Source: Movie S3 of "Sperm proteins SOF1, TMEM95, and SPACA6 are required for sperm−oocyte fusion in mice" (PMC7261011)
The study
The authors use CRISPR-Cas9 to knock out three testis-enriched genes in mice, Sof1 (also Llcfc1 or 1700034O15Rik), Tmem95 and Spaca6, and test male fertility and sperm function.

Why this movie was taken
It is part of the in vitro fertilization (IVF) test of Sof1. Cauda epididymal sperm from knockout males were mixed with cumulus-intact mouse oocytes in TYH medium, and the oocytes were observed afterwards. All sperm are knockout; there is no control in the two frames seen. Single panel, transmitted light; no fluorescent marker is described. The first and last frames show different arrangements of oocytes, so the field may be moved or the movie may join several views (unsure). Time after insemination, frame interval and scale are not given for this movie.

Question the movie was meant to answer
After IVF with sperm lacking Sof1, where are the sperm relative to the oocytes, how do they behave, and what state are the oocytes in?

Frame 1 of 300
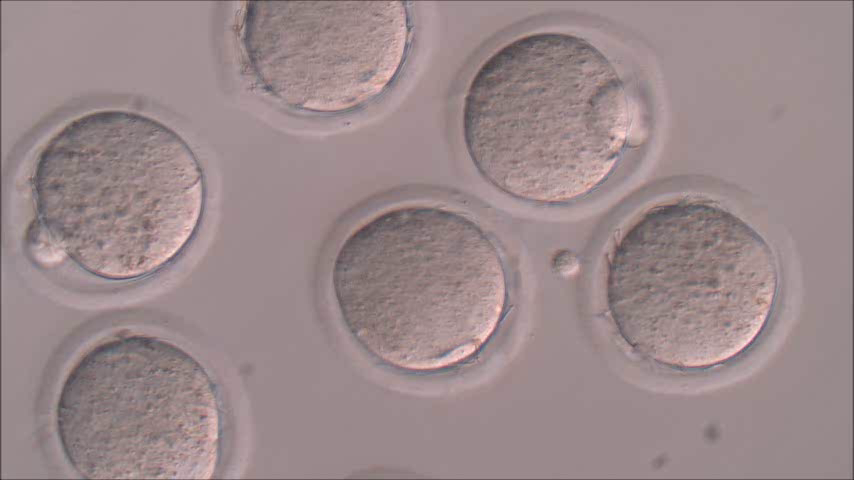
These are ovulated mouse eggs after insemination with Sof1-knockout sperm. Each egg sits inside a clear glycoprotein coat, the zona pellucida, with a narrow perivitelline space between coat and egg membrane. In normal fertilization, capacitated sperm pass the cumulus, undergo the acrosome reaction, cross the zona, then bind and fuse with the egg membrane. Binding depends on sperm IZUMO1 and egg JUNO, and egg CD9 supports fusion. Fusion triggers calcium oscillations, which complete meiosis, release the second polar body and lead to changes in zona and membrane that keep out further sperm. The experiment asks which step fails without Sof1.

Here the cumulus cells are gone from around the eggs, and the eggs are round, uncleaved and evenly granular, with no clear pair of pronuclei. Several carry slender, hooked or thread-like profiles lying against the egg surface inside the zona, most plainly on the egg beside the small free cell or fragment. These are probably sperm that have crossed the coat, several per egg, which would place any block after zona penetration. Two eggs show a rounded body at one edge, probably a polar body. One still frame cannot show motility, or distinguish bound from fused sperm.

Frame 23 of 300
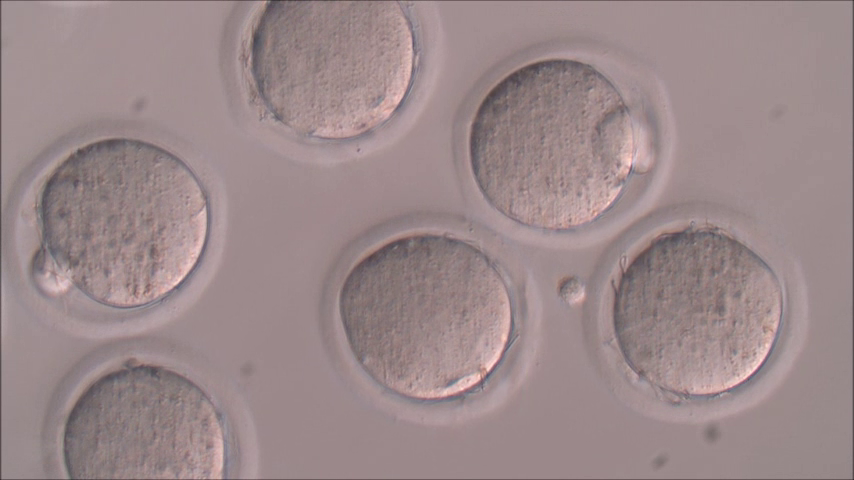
One Sof1-knockout sperm is probably still beating beneath the zona, although most threads there hold still. On the egg beside the free cell, a fine tail in the perivitelline space, a little along the rim from the hairpin-like thread, changes shape from one frame to the next between V-shaped, paired and blurred outlines. The neighbouring rim and cytoplasm stay sharp and in place, so this is tail movement and not field movement. The hairpin, probably a bent tail, and its straighter neighbour keep the same shape; they may be bound, wedged in the narrow gap or no longer motile. At least one sperm has therefore probably crossed the coat without losing motility.

The eggs remain arrested-looking: none cleaves, forms clear pronuclei or starts to push out a new polar body. All shift together with the free cell at the end, so the field moved, and the smoother cytoplasm is then motion blur.

In one egg, a smoother patch of cytoplasm lies under the presumed polar body. In mouse eggs, organelle-poor cytoplasm surrounds the metaphase II spindle near the first polar body, so this could be an unfertilized egg, but an early fertilization cone, a peripheral pronucleus or an overlapping polar body could look similar.

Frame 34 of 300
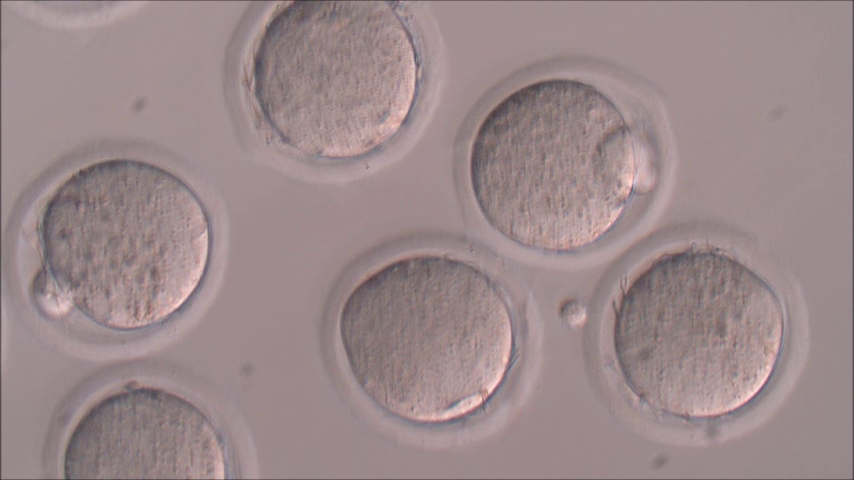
The eggs show no visible change; the whole field shifts together, pauses, then moves again. During the pause the cytoplasm is sharper, and the eggs in full view still show evenly scattered granules with no clear paired pronuclei. That fits eggs that have not been activated, but without a time after insemination, it could also mean that pronuclei have not formed yet or lie out of focus.

On the egg beside the free cell, the looped thread and its straighter neighbour stay at the same site, with no obvious beating. Stable contact fits sperm held at the egg membrane without fusing, though trapped or immotile sperm would look the same. The moving tail farther along the rim now appears as a shallow arc in the perivitelline space instead of a V, so it is probably still beating. Sperm beneath one zona are thus in different states.

The smooth domed patch under the presumed polar body persists in the sharper views, so blur did not create it. It may be spindle-associated cytoplasm, or partly the polar body overlapping the egg.

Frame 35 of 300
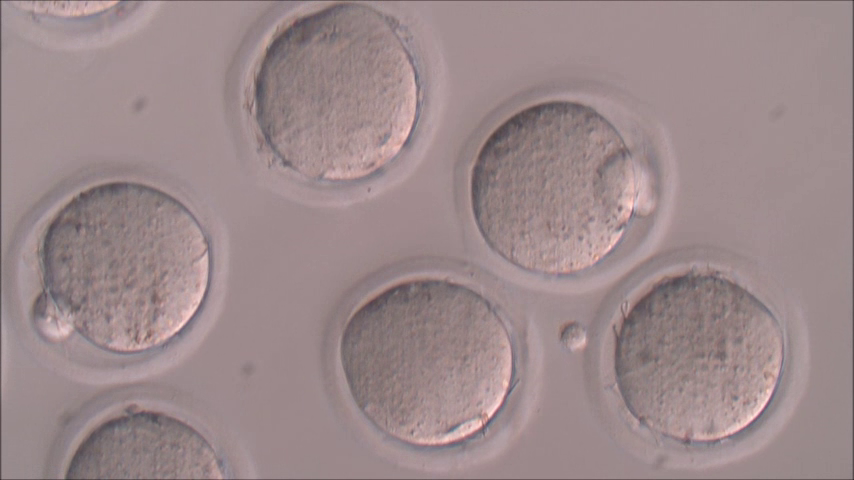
The eggs and the sperm on them did not visibly change. All of them, with the free cell, shift together by the same amount, so this is another move of the field. The bent thread and its straighter neighbour keep their place on the egg beside the free cell, which again shows these probable sperm being held or trapped at the egg surface rather than swimming.

The cytoplasm is still streaked by that movement, yet the egg with the domed patch shows coarse granules stopping near a curved boundary beneath the presumed polar body. Organelles therefore seem to be sparse in this region, as around a metaphase II spindle, although an early fertilization cone, a peripheral pronucleus or an overlapping polar body remains possible, so this egg alone cannot be called unfertilized. The other eggs in full view show no clear pronuclei, but blur limits that reading.

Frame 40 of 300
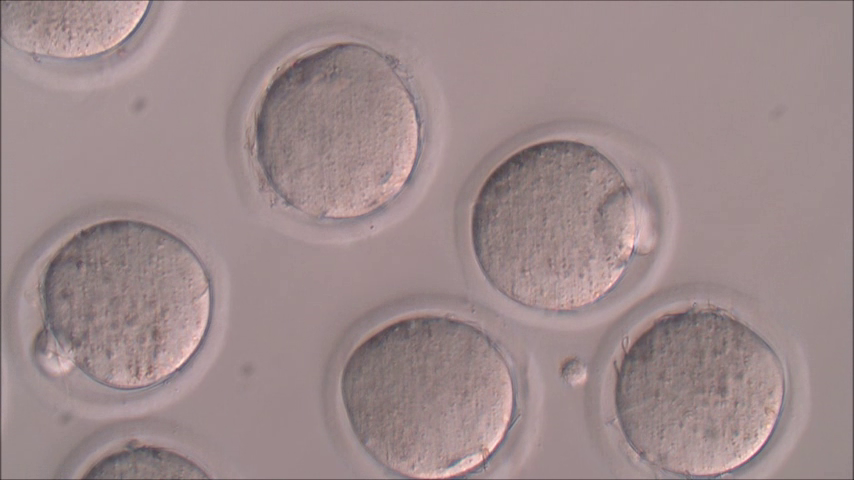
The eggs and the probable sperm inside their coats stay in the same state. All the eggs and the free cell slide together as the field moves, bringing more of a neighbouring egg into view, and its visible part is also granular, with no clear pronucleus.

Fine threads remain at the margins of several eggs, in clusters on some, and the bent one beside the free cell still keeps its place. If these are sperm, their number per egg is informative. In normal mouse eggs, fusion releases cortical granules whose protease, ovastacin, cleaves ZP2 and hardens the zona against later sperm. Eggs inseminated with fusion-defective sperm, such as Izumo1 knockouts, lack that trigger and collect sperm in the perivitelline space. The clusters here probably reflect the same failure, but these frames show neither fusion nor its absence directly.

The domed patch keeps its size and outline, but this stretch may be too short to separate a spindle region from a fertilization cone.

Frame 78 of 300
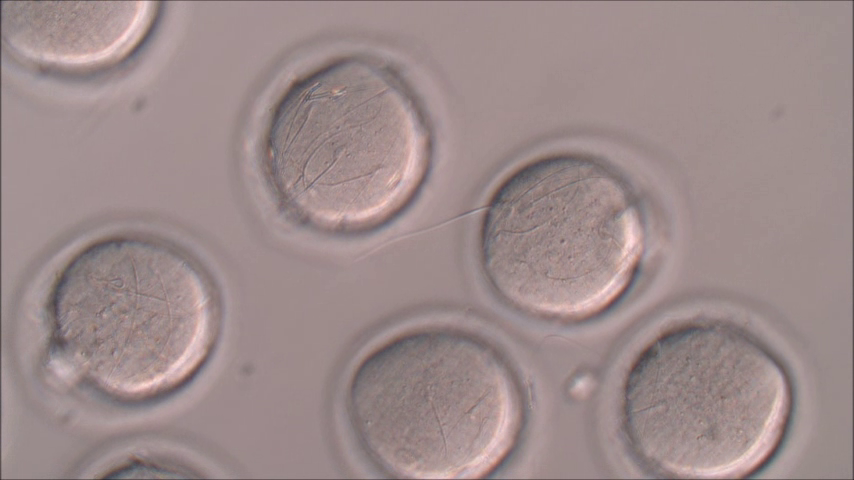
The uppermost complete egg slowly turns within its group. While the field is still, it rotates counterclockwise by about 3° in 17 frames, carrying its zona and rim threads with it, whereas its neighbours turn less than 0.5°. Mouse eggs in IVF are known to be rotated by beating sperm held at the zona, mostly counterclockwise (PMC5335560). Motile knockout sperm on this egg are the likely drivers, although a local current is possible and no beating tail is seen on it.

As the focus then moves from the midplane to one surface, long, thin sperm tails come into view across nearly every egg, several side by side on the uppermost one. They did not arrive now. Most curve within the egg outline at about the depth of its surface, which fits sperm in the perivitelline space, although some could lie on the outer zona. Midplane views therefore undercounted them. This strengthens the case that Sof1-knockout sperm can cross the zona, and that the zona block normally triggered by fusion has not been set up.

One tail from the domed-patch egg extends through or over its zona into the medium, and another lies outside a neighbouring egg's coat. Neither obviously beats. Pronuclei cannot be judged at this depth.

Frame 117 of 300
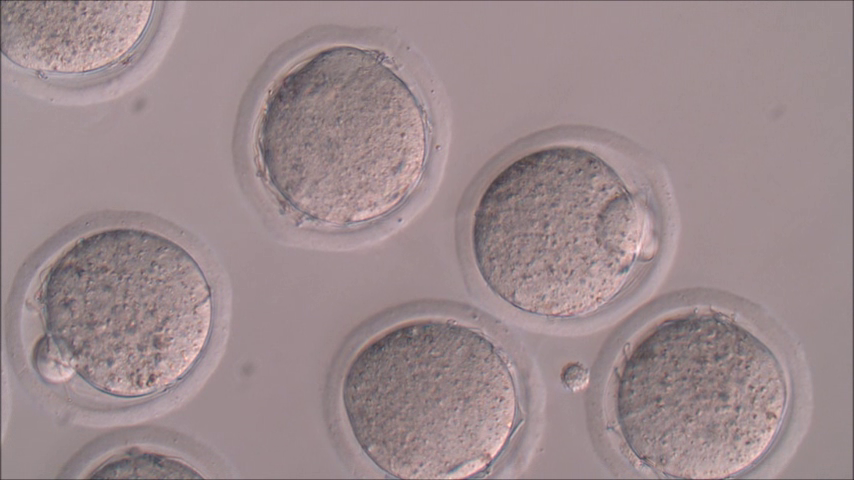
The eggs keep their sperm at the surface, not in the cytoplasm. As the focus returns to the midplane, the tails crossing each egg fade while sharp threads reappear around the rims, many between the egg membrane and the inner edge of the zona. Together the two depths show sperm spread around the egg within the perivitelline space, so many Sof1-knockout sperm have probably crossed the zona. In normal mouse fertilization the tail usually enters the egg too, and no such tail is evident in these interiors, although a thin one could be missed among the granules.

The uppermost complete egg keeps turning counterclockwise, by almost 5° over the last 20 frames, while its neighbours stay put. Its zona, membrane and threads turn as one body, so the drive probably acts on the coat, from beating sperm too faint or out of focus to see here.

The eggs still show no clear paired pronuclei at this depth. The domed patch keeps its sharp outline beside the presumed polar body, compatible with a spindle area, a fertilization cone or an indented polar body. The hairpin tail beside the free cell also persists, with no obvious beating. This pattern favours a block after zona penetration, at membrane binding or fusion, but cannot separate those two steps.

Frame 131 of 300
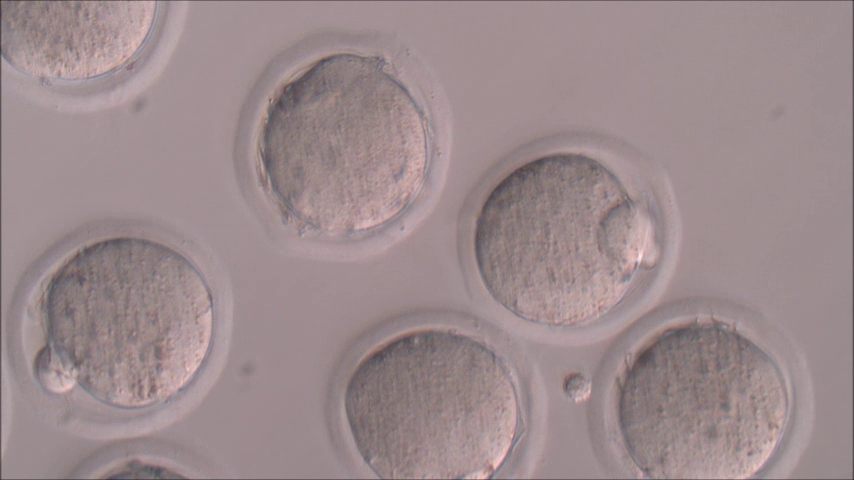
The uppermost egg stops its counterclockwise turn and swings back by about 1°, while its neighbours stay put. Real mouse eggs in IVF reverse now and then as zona-bound sperm come and go (PMC5335560), so the balance of forces from its sperm has probably changed, although a small jolt of the field could contribute. At the end everything shifts together as the field moves, and the streaked cytoplasm is then motion blur.

Beneath the zona, the visible sperm keep their places. The hairpin tail on the egg beside the free cell keeps its bend, and the short threads along that egg's upper rim also hold position, with no visible beating. These sperm are therefore probably immotile or tightly held by now, although sampling in step with a beat, or too brief a recording, could hide movement. Stillness alone does not show that they have bound or fused.

The domed patch contains some granules, so organelles are not fully excluded, and a polar body pressed into the egg could give the same outline. No paired pronuclei are evident.

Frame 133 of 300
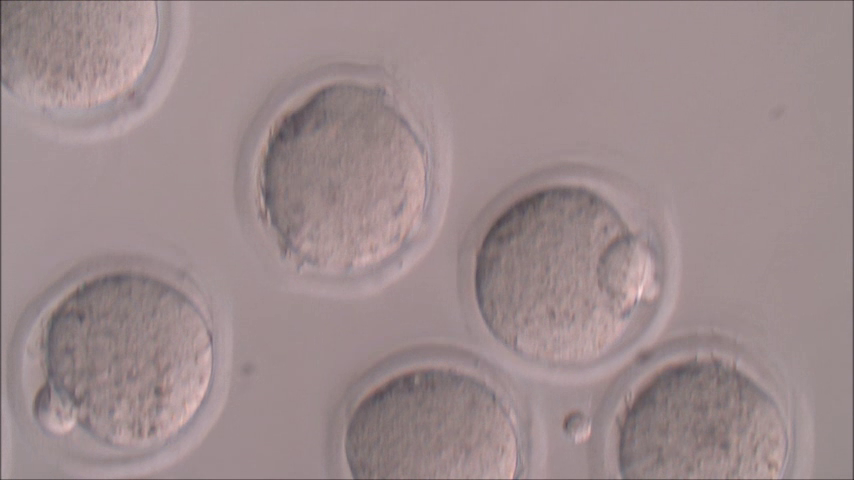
The eggs and the sperm within their coats show no visible biological change in these few frames. All the eggs and the free cell move together as the field shifts. The dark smudge now seen on the zona next to the domed-patch egg is therefore not evidence of a sperm arriving, since similar spots stay put while the eggs move past them and probably lie in the optics.

The hairpin tail beside the free cell, and the threads along the rim of the uppermost complete egg, travel with their eggs and keep their places. That does not show attachment, because the free cell, joined to no egg, moves by the same amount. Their position beneath the zona remains the useful evidence, and it cannot tell binding from trapping.

The domed patch and its rounded neighbour also keep their outlines, leaving spindle region, fertilization cone and indented polar body all possible. Blur limits any judgement of pronuclei here.

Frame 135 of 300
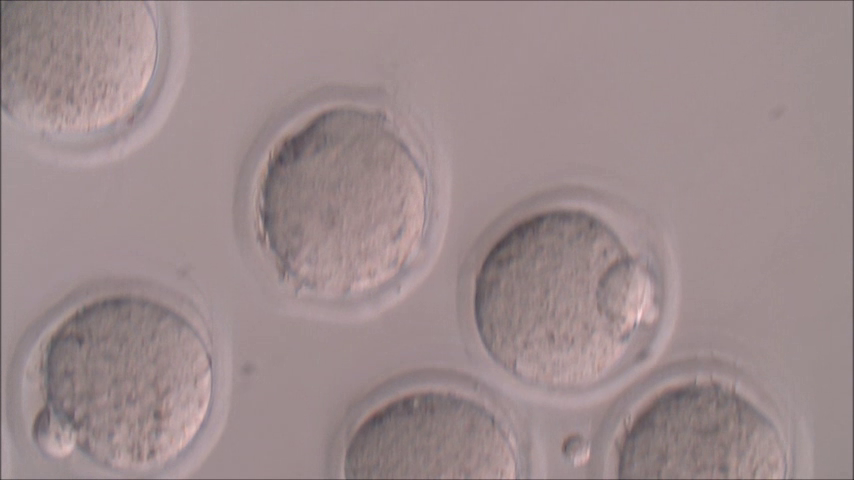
The eggs and the sperm inside their coats did not visibly change: no egg cleaves, extrudes a polar body or forms evident paired pronuclei, and all of them shift together as the field moves again. The hairpin tail on the egg beside the free cell and the threads along the rim of the uppermost complete egg keep their places on their eggs, with no obvious beating, though blur would hide small movements. Sof1-knockout sperm probably crossed the coat, but binding, trapping and loss of motility cannot be told apart here.

The domed patch and adjoining rounded body also keep their outlines, so this very short stretch does not settle what they are.

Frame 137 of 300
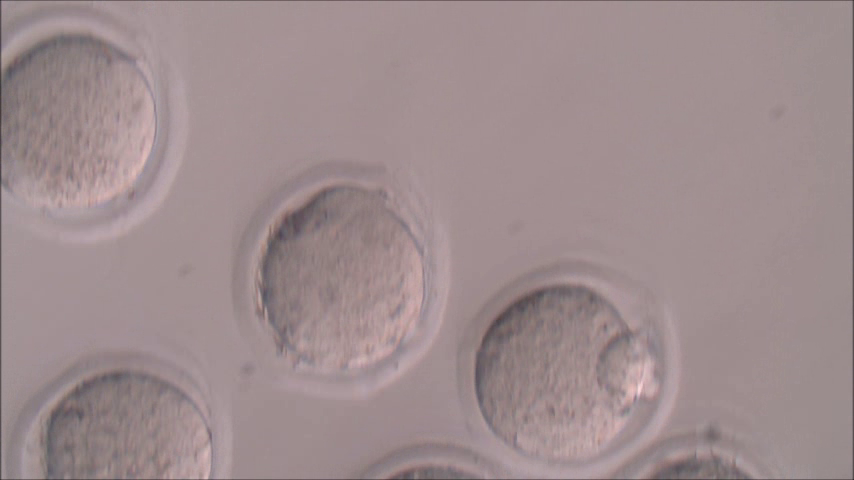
The eggs and the sperm within their coats show no biological change in this very short interval. Every egg shifts together as the field moves, carrying the free cell and the hairpin tail beside it out of view, so that tail can no longer be followed.

The move brings most of another egg into view at the field's edge. It too is round, uncleaved and evenly granular, with no evident pair of pronuclei, which adds one more egg that looks unactivated, although timing and focus still limit that reading. It shows few clear threads around its rim, but the surface views showed that this depth undercounts sperm, so it need not hold fewer.

The uppermost complete egg keeps its row of short threads between membrane and zona, with no obvious beating. That still fits Sof1-knockout sperm stopping after zona penetration, without showing whether binding or fusion fails. The domed patch also remains unchanged and unresolved.

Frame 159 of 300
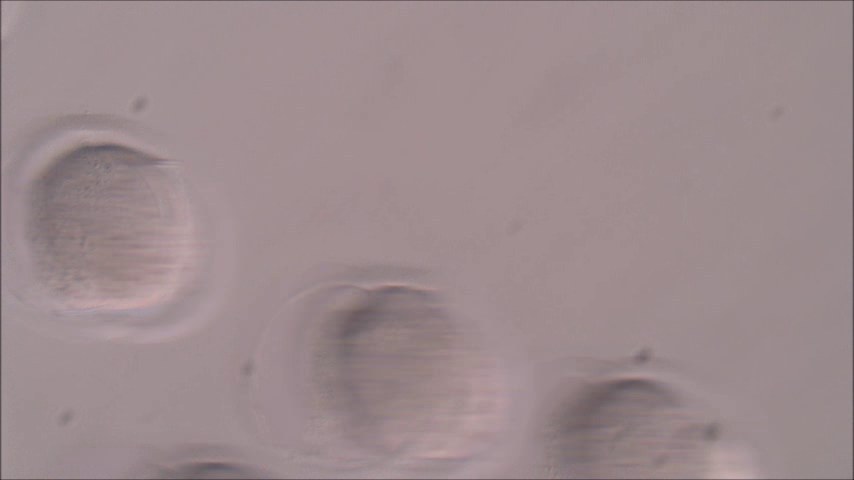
The middle egg, now in full view and formerly the uppermost, has turned back clockwise by about 4° since before the field moved, and it then holds still through the pause. The turning has therefore reversed and stopped, probably because the balance of forces from its attached sperm changed, although the field movement may have nudged the egg. The smeared, doubled outlines at the end are motion blur, not cells shrinking or the perivitelline space widening.

The pause gives a sharp view of this egg. A small knot of fine, refractile profiles sits between its membrane and the zona, opposite the row of threads followed earlier, and keeps its place with no obvious beating. These are probably more Sof1-knockout sperm, though some could be membrane fragments. Sperm on both sides of one egg fit repeated zona penetration without an effective block. The neighbouring egg also keeps a short thread projecting from its edge toward the zona.

The middle egg's cytoplasm is granular throughout, with no evident paired pronuclei, so it still looks unactivated at this depth. The domed patch on the other egg persists until blur hides it, still unresolved. Nothing here separates failed binding from failed fusion.

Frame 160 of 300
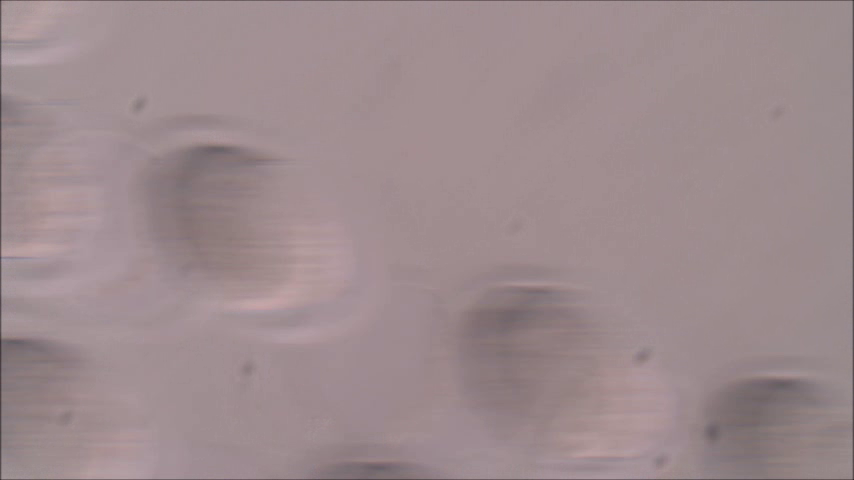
The eggs and their sperm show no biological change across this single frame step. Every egg slides the same way by about the same amount, while the dark specks in the optics stay put, so the field is moving. The softened membranes and streaked cytoplasm come from motion blur and do not mean that granules have dispersed or that the eggs are being activated.

The move brings parts of at least three more eggs into view beside the group. Their visible edges are smoothly curved, with no cleavage furrow, but too little of each is visible and the blur is too strong to judge pronuclei, polar bodies or perivitelline sperm. They could show whether sperm accumulation beneath the zona is common among eggs inseminated with Sof1-knockout sperm, but for now they neither strengthen nor weaken the case for a block after zona penetration.

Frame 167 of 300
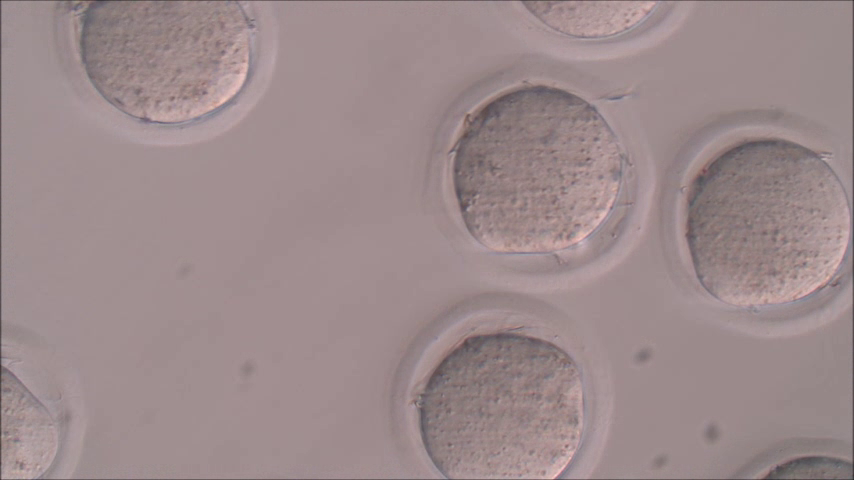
The same pattern now appears in a second group of eggs: Sof1-knockout sperm have collected beneath the zona of several eggs that look unactivated. As the field comes to rest and sharpens, the central egg shows fine threads on opposite sides of its perivitelline space. The egg below it has several lying together in a wider gap, and its neighbour has a few at the rim. These are probably sperm, so crossing the zona is not peculiar to the first group, which strengthens the case for a later block.

One thread by the central egg points outward across its zona, so that sperm is probably attached to the coat or only partly through. Its outline varies slightly, too little to call beating, and the threads inside the zona hold position.

The eggs are uncleaved and granular, with no evident paired pronuclei or clear second polar body at this depth. The central egg's flattened lower edge has no clear cause. Failed binding and failed fusion remain equally possible.

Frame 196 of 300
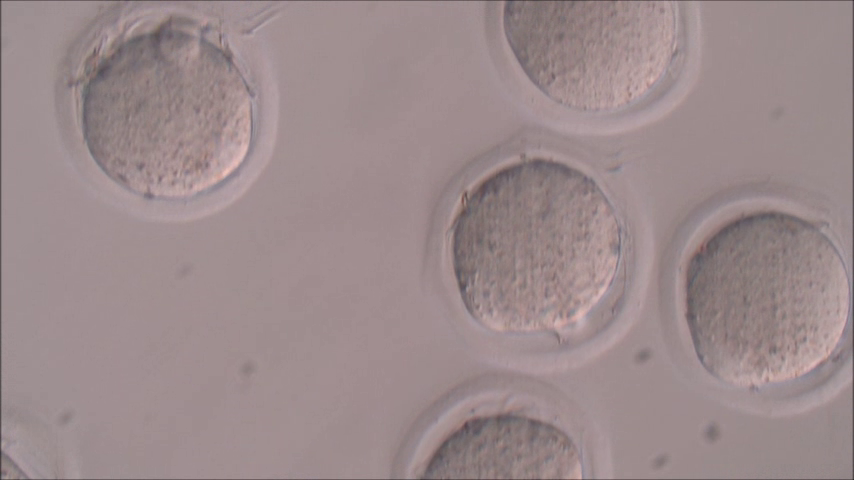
The sperm outside the central egg's zona is beating while the egg itself stays still and sharp. Before the field moves, its outward tail flexes about a fixed head at the coat, alternating between a short bent outline and a long, straight one within a frame or two, so this Sof1-knockout sperm is motile. The neighbouring egg rocks by about 2° one way and then 4° back, as eggs pushed by attached sperm can do, although its driver is not seen. Beneath the central egg's zona, the threads, including the forked one at its flattened edge, hold their places.

Sperm have also collected beneath the zona of the egg that now comes fully into view, one of the clearest cases so far. Many fine, crossing threads crowd its perivitelline space on one side, around a pale rounded body, probably a polar body, first or second. A tail reaches out across the zona there; its paired outline could be motion blur or two positions of a beating tail.

The cytoplasm of the eggs in view shows no evident paired pronuclei. The central egg's flattening persists, so it is stable, perhaps where a faint body in the gap presses on it. Sperm accumulation still favours a block after zona penetration, without separating binding from fusion.

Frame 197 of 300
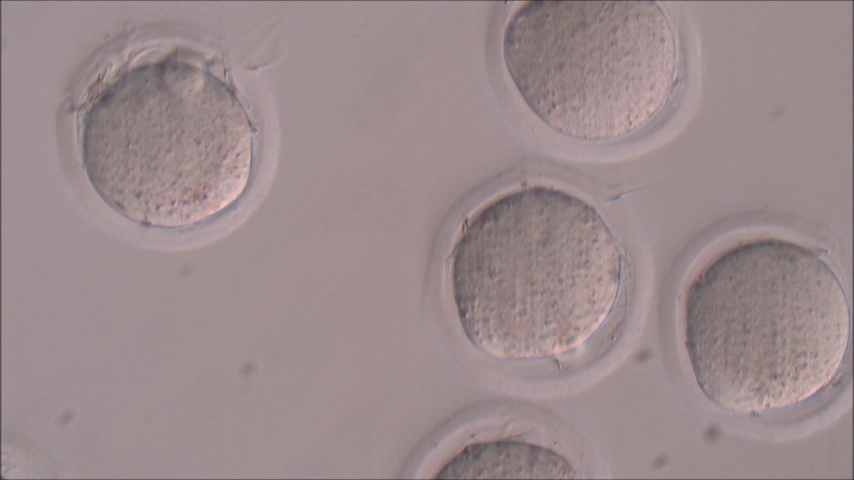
Sof1-knockout sperm on the outside of the zona probably still beat their tails, while those beneath it stay still across this step. All the eggs move together as the field shifts, but the outward tail on the sperm-crowded egg changes shape relative to its zona: two straight, diverging strokes become a lower, curved one with a faint trace above. The tail outside the central egg also looks sharper and straighter now, in line with its earlier beating. By contrast, the forked thread at that egg's flattened edge and the threads around its rim keep their shapes. Field motion would have shifted the tail without reshaping it, so beating explains the change better, though a single step and possible frame blending leave this tentative.

If it is beating, some knockout sperm remain motile and attached to the coat, which fits a zona that still accepts sperm. The eggs themselves are unchanged, with no evident pronuclei, and failed binding and failed fusion remain unseparated.

